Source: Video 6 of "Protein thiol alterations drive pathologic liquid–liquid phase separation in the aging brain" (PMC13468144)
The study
The authors examine chemical modifications of protein cysteines in the ageing mouse brain and test whether they affect biomolecular condensates, including stress granules. G3BP2, a protein that starts stress granule formation, has a single cysteine, C73.

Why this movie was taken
It is the mutant counterpart of a movie of wild-type G3BP2. Live wild-type mouse embryonic fibroblasts (MEFs) express GFP-tagged G3BP2 with C73 changed to serine (C73S). Cells received 500 µM sodium arsenite for 15 min, then were recorded by confocal microscopy while Na2S, an H2S source, was injected to 100 µM. The purple-to-yellow signal is presumably GFP–G3BP2 in an intensity colour map, and grey is presumably Hoechst-stained DNA; neither is labelled in the frames seen. Single panel. Images were taken every 16 s; the printed clock runs from 00:00 to 16:48 min. The injection time, and whether a second dose was given here as for wild type, are not stated. No scale bar is visible in the frames seen.

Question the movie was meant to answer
Does the distribution of C73S GFP–G3BP2 in arsenite-treated cells change after H2S is added, and if so, how and when?

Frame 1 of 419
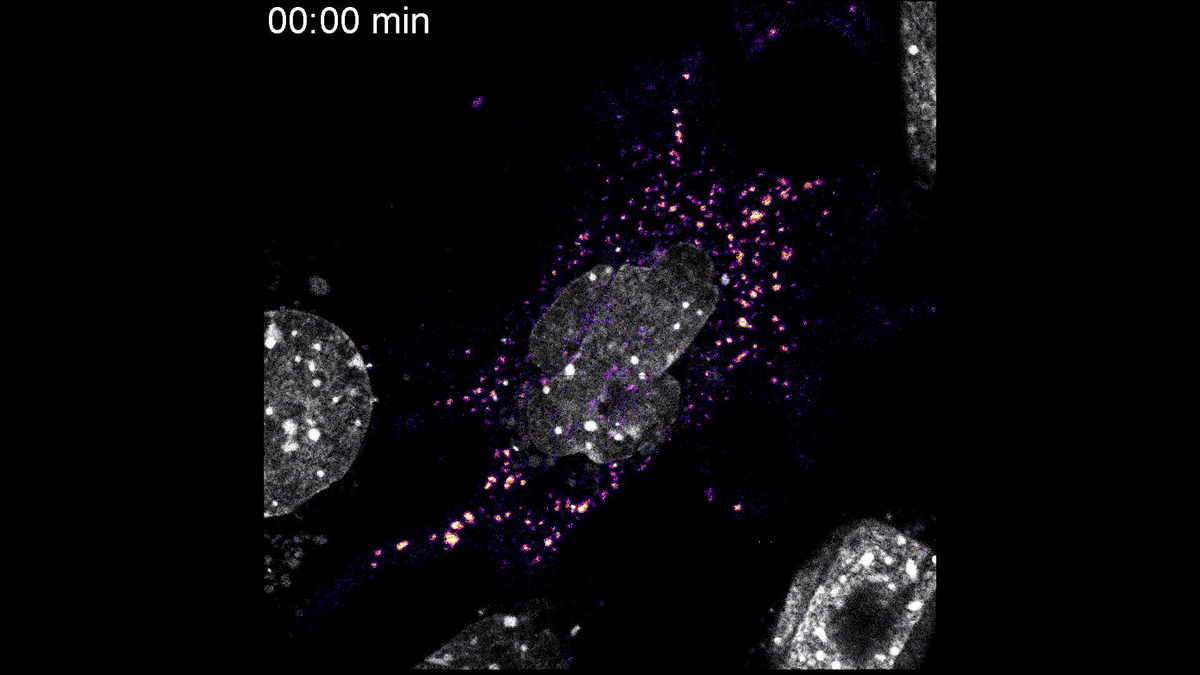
This fibroblast has packed much of its G3BP2-C73S into stress granules, seen as well over a hundred bright puncta around its lobed nucleus and out along a tapering process, with only faint dilute signal between them. A separate patch of cytoplasm beyond the cell's broad end holds a few weak puncta, suggesting a second, much dimmer expressing cell. The other nuclei in the field, with the bright chromocentres typical of mouse cells, have almost no GFP around them, so one cell essentially carries the experiment.

From other work, arsenite activates the kinase HRI, which phosphorylates eIF2α and stalls translation initiation (PMC5344523). Ribosomes run off, and the exposed mRNA is crosslinked by G3BP dimers into a condensate whose proteins keep exchanging with the cytosol. C73 lies in the NTF2-like domain, which dimerizes and binds partners in the related G3BP1 (PMC3852005). H2S donors can lead to persulfidation of reactive cysteines (–SH to –SSH); serine at position 73 cannot be modified this way. The test is whether granules lacking this thiol still respond to sulfide.

The puncta suggest that C73 is not needed for G3BP2 to enter granules, though endogenous wild-type G3BP1 and G3BP2 are presumably present and could recruit the mutant. Without a pre-arsenite frame, granules caused by overexpression alone cannot be excluded. Weak signal across the nucleus follows lines, probably cytoplasm lying in nuclear folds.

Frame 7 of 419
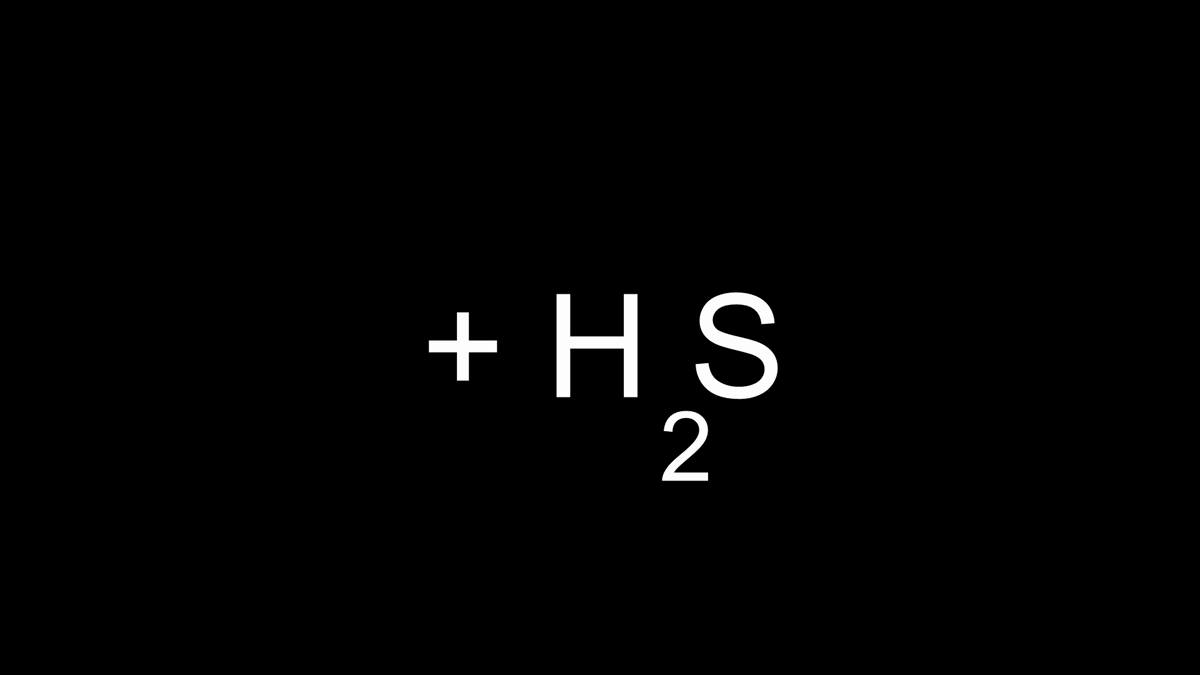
Sulfide is being introduced to the granule-loaded fibroblast at this point: a "+ H2S" card replaces the image, so no cell response can be read yet. Only the 00:00 image precedes the card, so the pre-sulfide baseline is a single time point and cannot show whether granules were still growing or the cell was already moving. The card does not give the exact injection time.

Chemically, Na2S at physiological pH becomes mostly HS⁻ plus a substantial fraction of H2S, which crosses membranes freely and should reach the cytosol within seconds of mixing. H2S does not persulfidate a plain thiol directly; it reacts with oxidised thiol products such as disulfides and sulfenic acids (PMC6406583), and arsenite stress probably supplies some of these. Serine at position 73 closes that route only at this site. A later change could still arise through endogenous G3BPs, other granule proteins, sulfide binding arsenite, or inhibition of mitochondrial respiration. Persistent granules would be consistent with a need for C73.

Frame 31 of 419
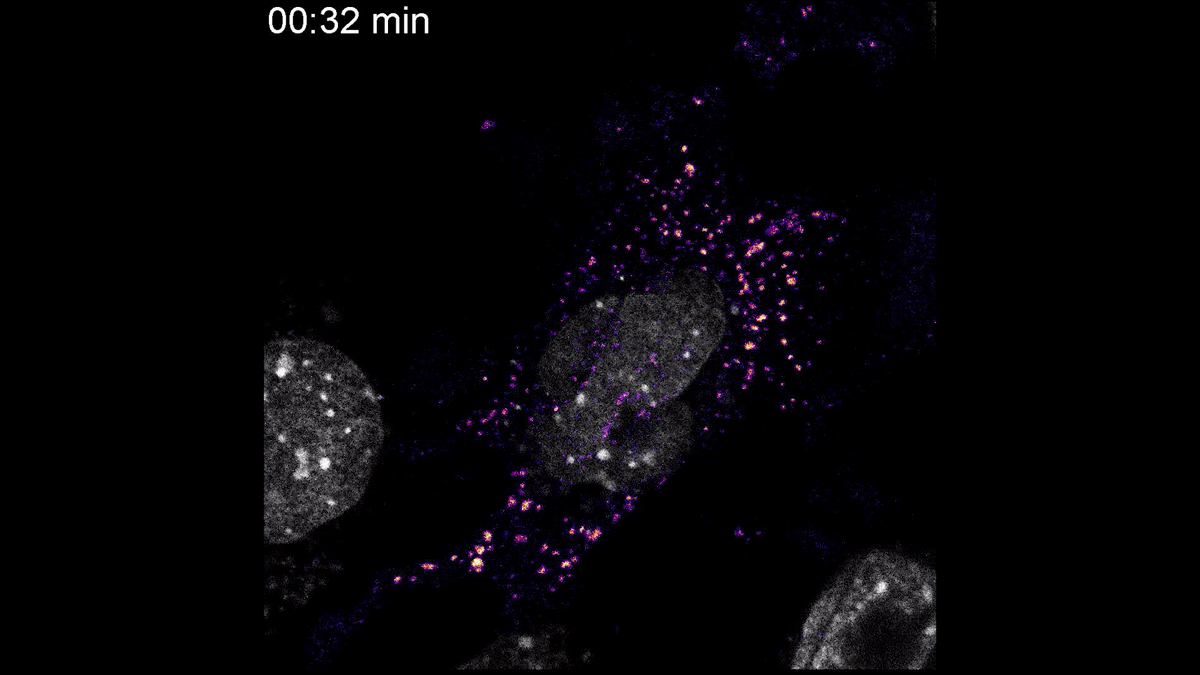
The fibroblast still holds G3BP2-C73S in granules at 00:32, arranged much as before around the lobed nucleus and along the tapering process, and the cytosol between them stays dim, so no wholesale release into the dilute pool is evident. The granules do look weaker, but the whole field has shifted together since 00:00, and chromatin has dimmed by roughly a quarter or more in every well-seen nucleus, alongside a similar loss of GFP. A knock to the sample and a change of focus explain this better than dissolution. The jolt also suggests that the injection fell in the unrecorded gap after 00:00, so sulfide has been present for about half a minute at most.

That argues against near-instant dissolution, but it cannot yet separate resistance from a slow response. In other work, G3BP exchanges within seconds while whole granules usually take minutes to disassemble, because mRNA and its binding partners must also let go.

Most granules are small, with a few larger, irregular ones near the base of the process, as expected soon after arsenite, before much fusion.

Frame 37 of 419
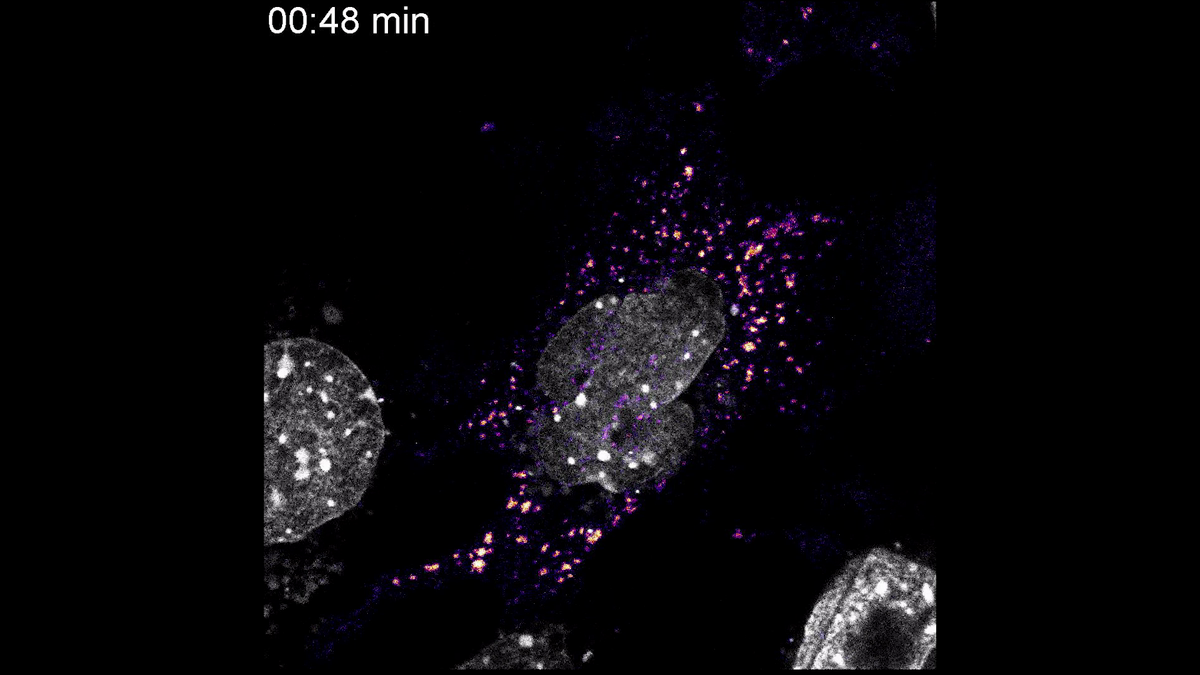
The fibroblast's G3BP2-C73S granules persist through this 16 s step. Most can be matched one to one with those at 00:32, including the large ones at the base of the process and the cluster beside the nucleus, and the cytosol between them has not filled with released protein. Their nearly fixed positions suggest that the granules are held in crowded cytoplasm, with little long-range transport or fusion on this timescale. Stable granules need not be static inside, because G3BP2 could be exchanging without changing the total in each one.

The granules brighten back almost to their 00:00 level, in both number and summed signal, but this should not be read as fresh recruitment of G3BP2: chromatin sharpens and brightens in every nucleus at once, including non-expressing cells, so focus has recovered after the disturbance at 00:32. The recovery confirms that the earlier dimming was not dissolution. With under a minute of sulfide exposure at most, the mutant shows no early loss, though a slower response remains open.

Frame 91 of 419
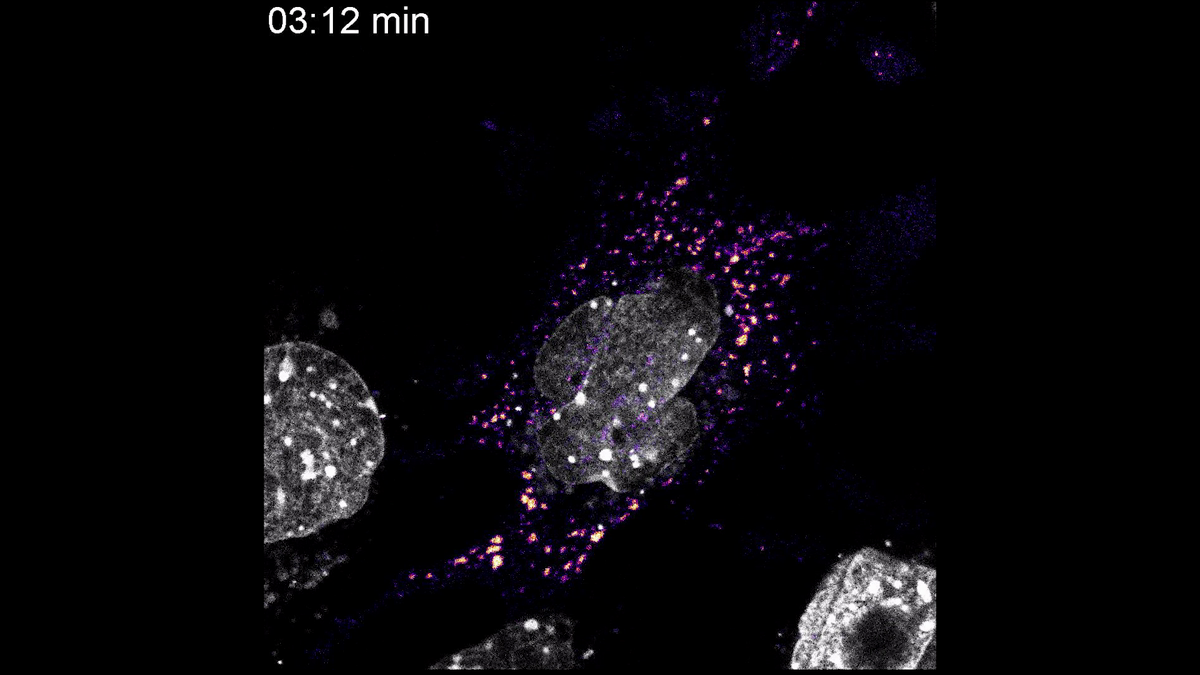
The fibroblast keeps its G3BP2-C73S in granules through roughly three minutes of sulfide at most. Most of the bright assemblies beside the nucleus and at the base of the process persist, and the cytosol between them gains no obvious haze of released protein. Sulfide should have reached the cytosol well before now, so slow delivery is a less likely reason for the lack of response. Slower disassembly remains possible.

What does change is the cytoplasm carrying the granules. Those along the process, at the broad end and along the opposite flank shift gradually toward the nucleus, largely keeping their arrangement, while the chromocentres move much less. This looks like mild cell retraction rather than independent granule transport, probably actomyosin tension or weakened adhesion under arsenite; a sulfide effect cannot be excluded.

An isolated punctum pair beyond the cell margin moves and dims, but so faint a structure could simply be leaving the focal plane, so it is weak evidence of dissolution.

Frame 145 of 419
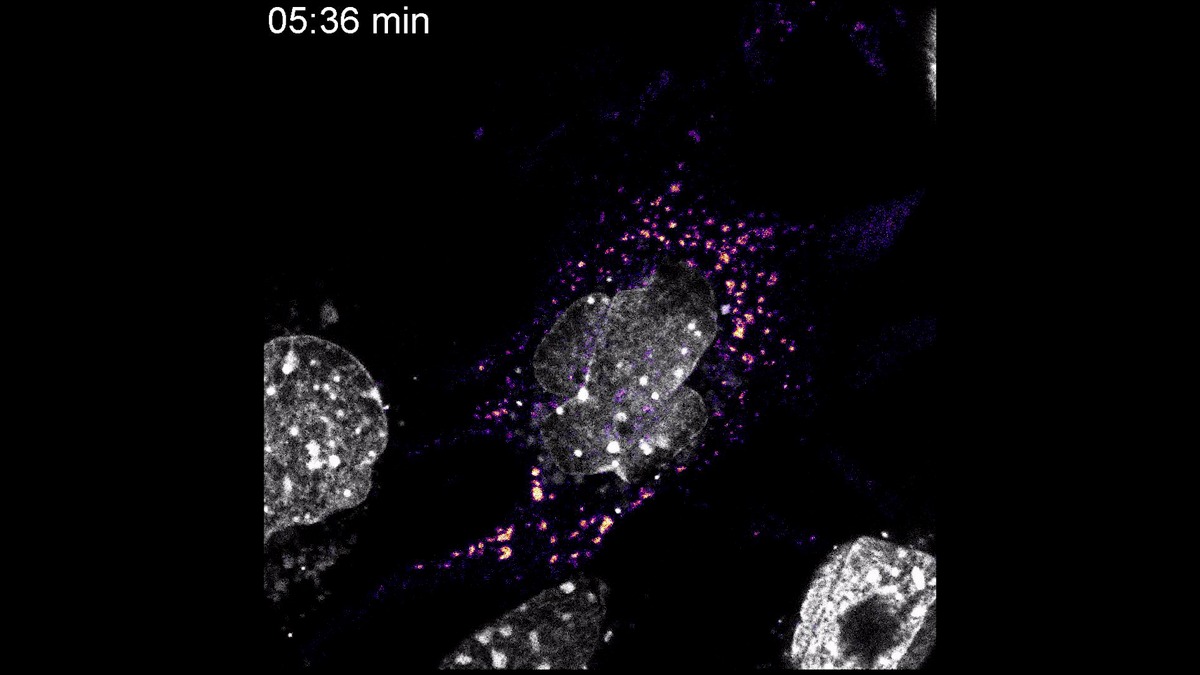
The fibroblast keeps G3BP2-C73S condensed through at most five and a half minutes of sulfide. The large assemblies at the base of the process and beside the nucleus remain bright, many small granules can still be matched, and the cytosol between them has not filled with GFP. This weakens the case for a moderately slow response as well as a fast one, though C73 dependence still rests on the wild-type comparison.

Cell retraction continues. Granules in the process and at the broad end move inward from opposite sides, which stage drift alone cannot produce. A dim neighbouring patch narrows into a taper and the nucleus beyond the process shifts, so the movement is not unique to the mutant-rich cell; shared arsenite stress is a plausible cause.

Some broad-end granules now look rounder, perhaps through relaxation or focus. A distal granule and faint puncta in neighbouring cytoplasm dim, but they lie in moving edges and fluctuate, so local dissolution is unproven.

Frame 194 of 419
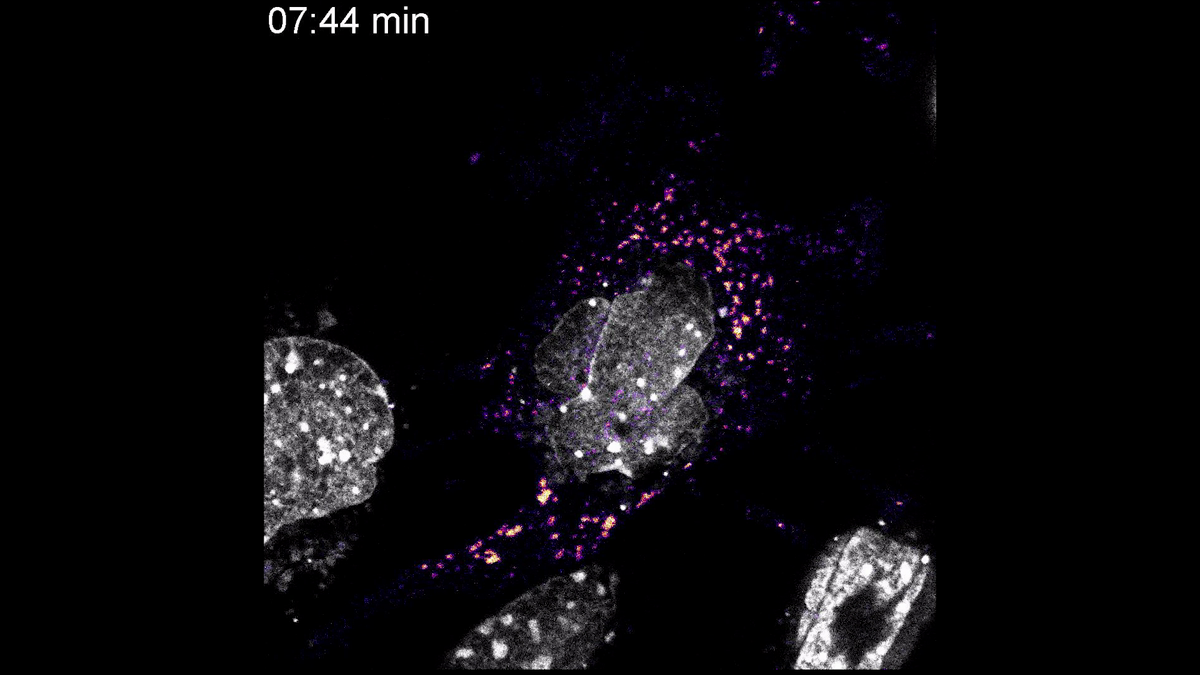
The fibroblast still holds G3BP2-C73S in granules after at most about seven and a half minutes of sulfide. The large assemblies beside the nucleus and at the base of the process stay bright, and the cytosol gains no haze, so wholesale disassembly has not begun. Two large neighbours in the process draw steadily apart and remain distinct bodies, so granules here can move relative to one another, by transport or local flow, without fusing or shrinking away.

Remodelling continues around them. The dim tapered patch of cytoplasm holds its shape until about 06:08, then withdraws and breaks into ragged, speckled signal, probably as a weakly attached edge lets go. The brightest nucleus grows more folded and its cavity more angular, probably because spreading tension on it changes.

In thin cytoplasm near that nucleus, a faint punctum strengthens from about 06:40 and another persists. Focus or thickening could explain this as well as recruitment, but it weakens the earlier suggestion of local dissolution there.

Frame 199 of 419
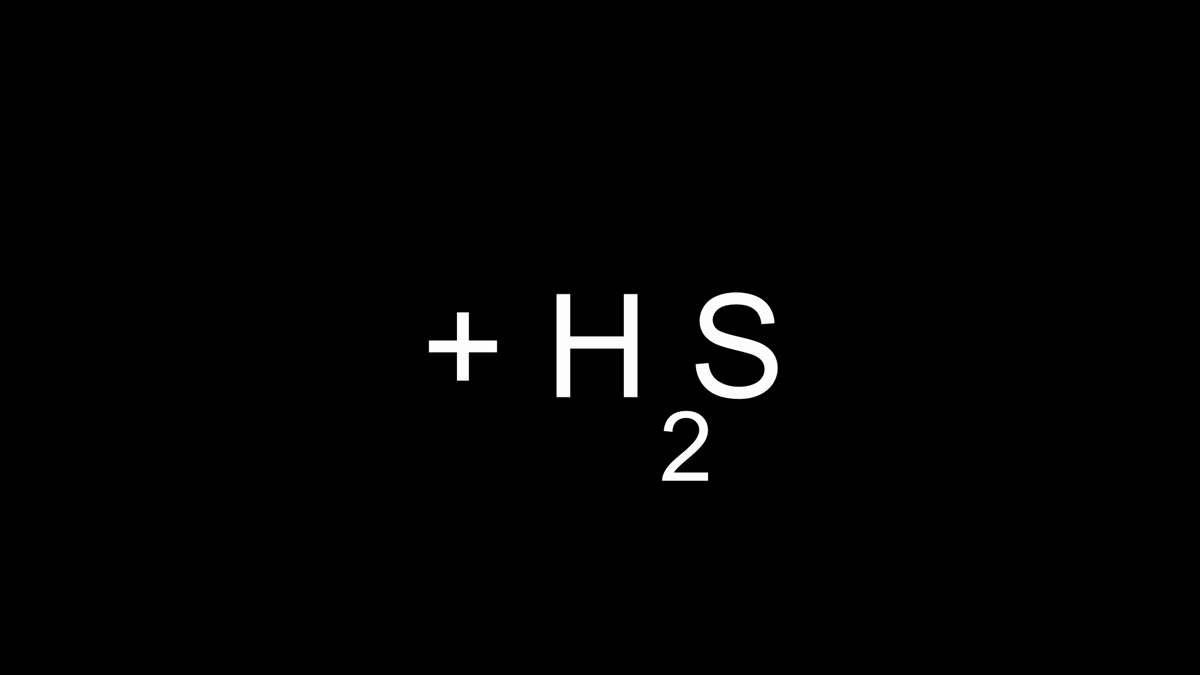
The mutant-expressing fibroblast is apparently being given sulfide again: a second "+ H2S" card replaces the image soon after 07:44. This suggests that the mutant received two additions, but the dose and exact injection time are not given, and no cell response can be read from the card.

A repeat dose makes sense because sulfide is short-lived. In other work, H2S escapes from open dishes within minutes, and mitochondria oxidise it through sulfide:quinone oxidoreductase; arsenite may bind some too. The earlier "minutes of sulfide" are therefore better read as time since a probably fading pulse, not steady exposure.

At 07:44 the cell still held bright G3BP2-C73S granules beside its nucleus and in the process, giving this dose a well-followed baseline. Dissolution should shrink granules while cytosolic GFP rises; dimming shared with the chromatin would instead suggest a focus shift. Persistence would weaken the idea that the first dose was merely too small or brief.

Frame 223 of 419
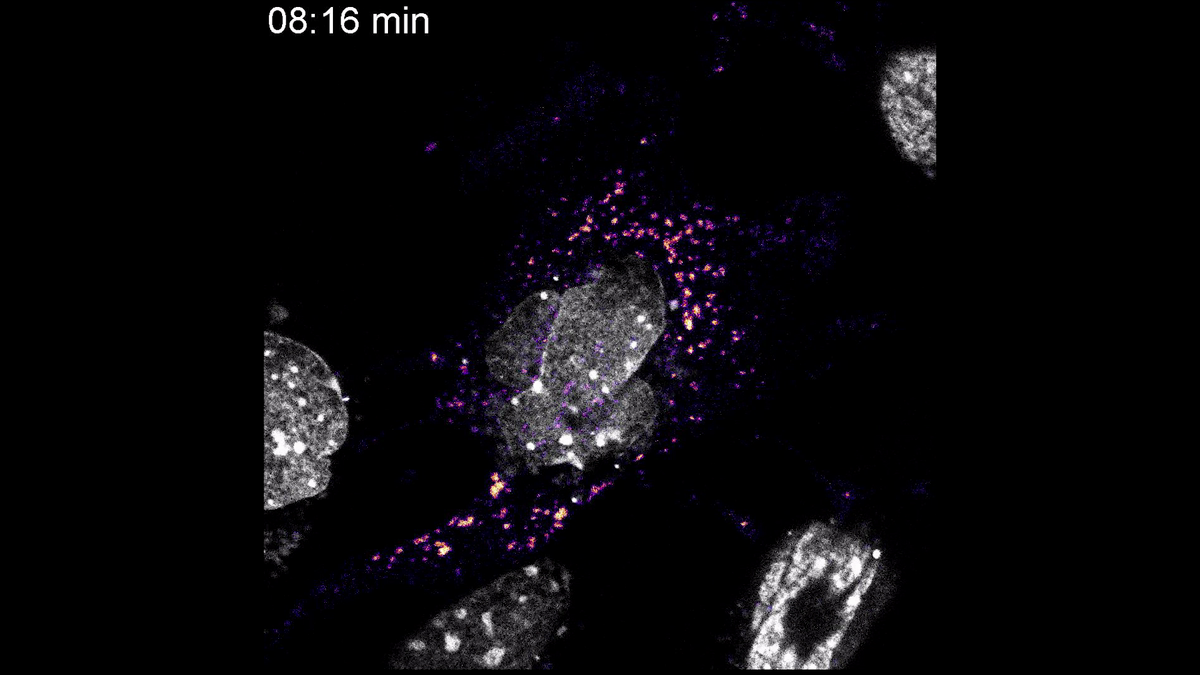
The fibroblast still keeps G3BP2-C73S in granules at most about half a minute after the second sulfide addition. Bright assemblies remain beside the nucleus, at its base and along the process, with dozens of smaller ones around the upper nuclear margin, and the cytosol between them stays dark rather than filling with released GFP. The whole field has jumped sideways since 07:44, which brings more of the upper neighbour's nucleus into view and suggests that the injection jolted the sample; this is not cell migration. Granule number and summed signal are essentially those of 07:44, and the chromocentres are crisp, so a gross focus loss is not hiding a response. As after the first dose, near-instant dissolution is unlikely, but this is too early to judge a slower one.

The faint punctum in thin cytoplasm near the brightest nucleus is still distinct, which further weakens the idea that granules there were dissolving.

Weak GFP runs along the crease between two nuclear lobes, beside a sharp chromatin edge, which supports the earlier reading that it lies in cytoplasm-filled folds rather than in the nucleoplasm.

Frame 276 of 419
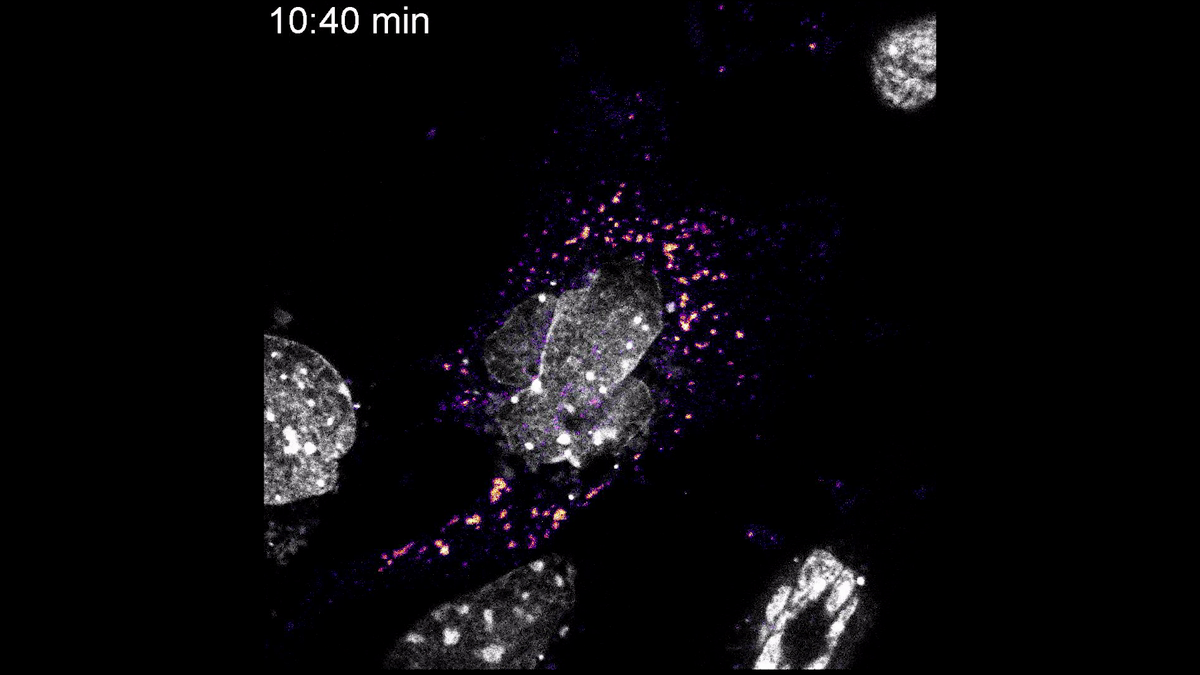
The mutant-expressing fibroblast keeps G3BP2-C73S condensed for at most about three minutes after the second sulfide addition. Large assemblies at the base of the process and beside the nucleus stay bright, many smaller granules persist, and the cytosol gains no haze. With two doses tolerated, a first pulse that was merely too weak or brief becomes a less likely explanation, although slow disassembly remains possible.

The cells themselves keep remodelling. A faint strand of cytoplasm reaching a punctum near the brightest nucleus fades by about 09:04, leaving a compact patch, as if a thin extension had withdrawn. The punctum persists. The dim patch beyond the broad end also compacts and shifts. The brightest nucleus and the upper neighbour's nucleus move apart while the central nucleus barely moves, so this is not stage drift. The brightest nucleus also narrows and looks more folded, probably because its cell is losing spreading tension. Contraction thus proceeds without obvious granule loss; arsenite stress is a likely cause, but a sulfide contribution cannot be excluded.

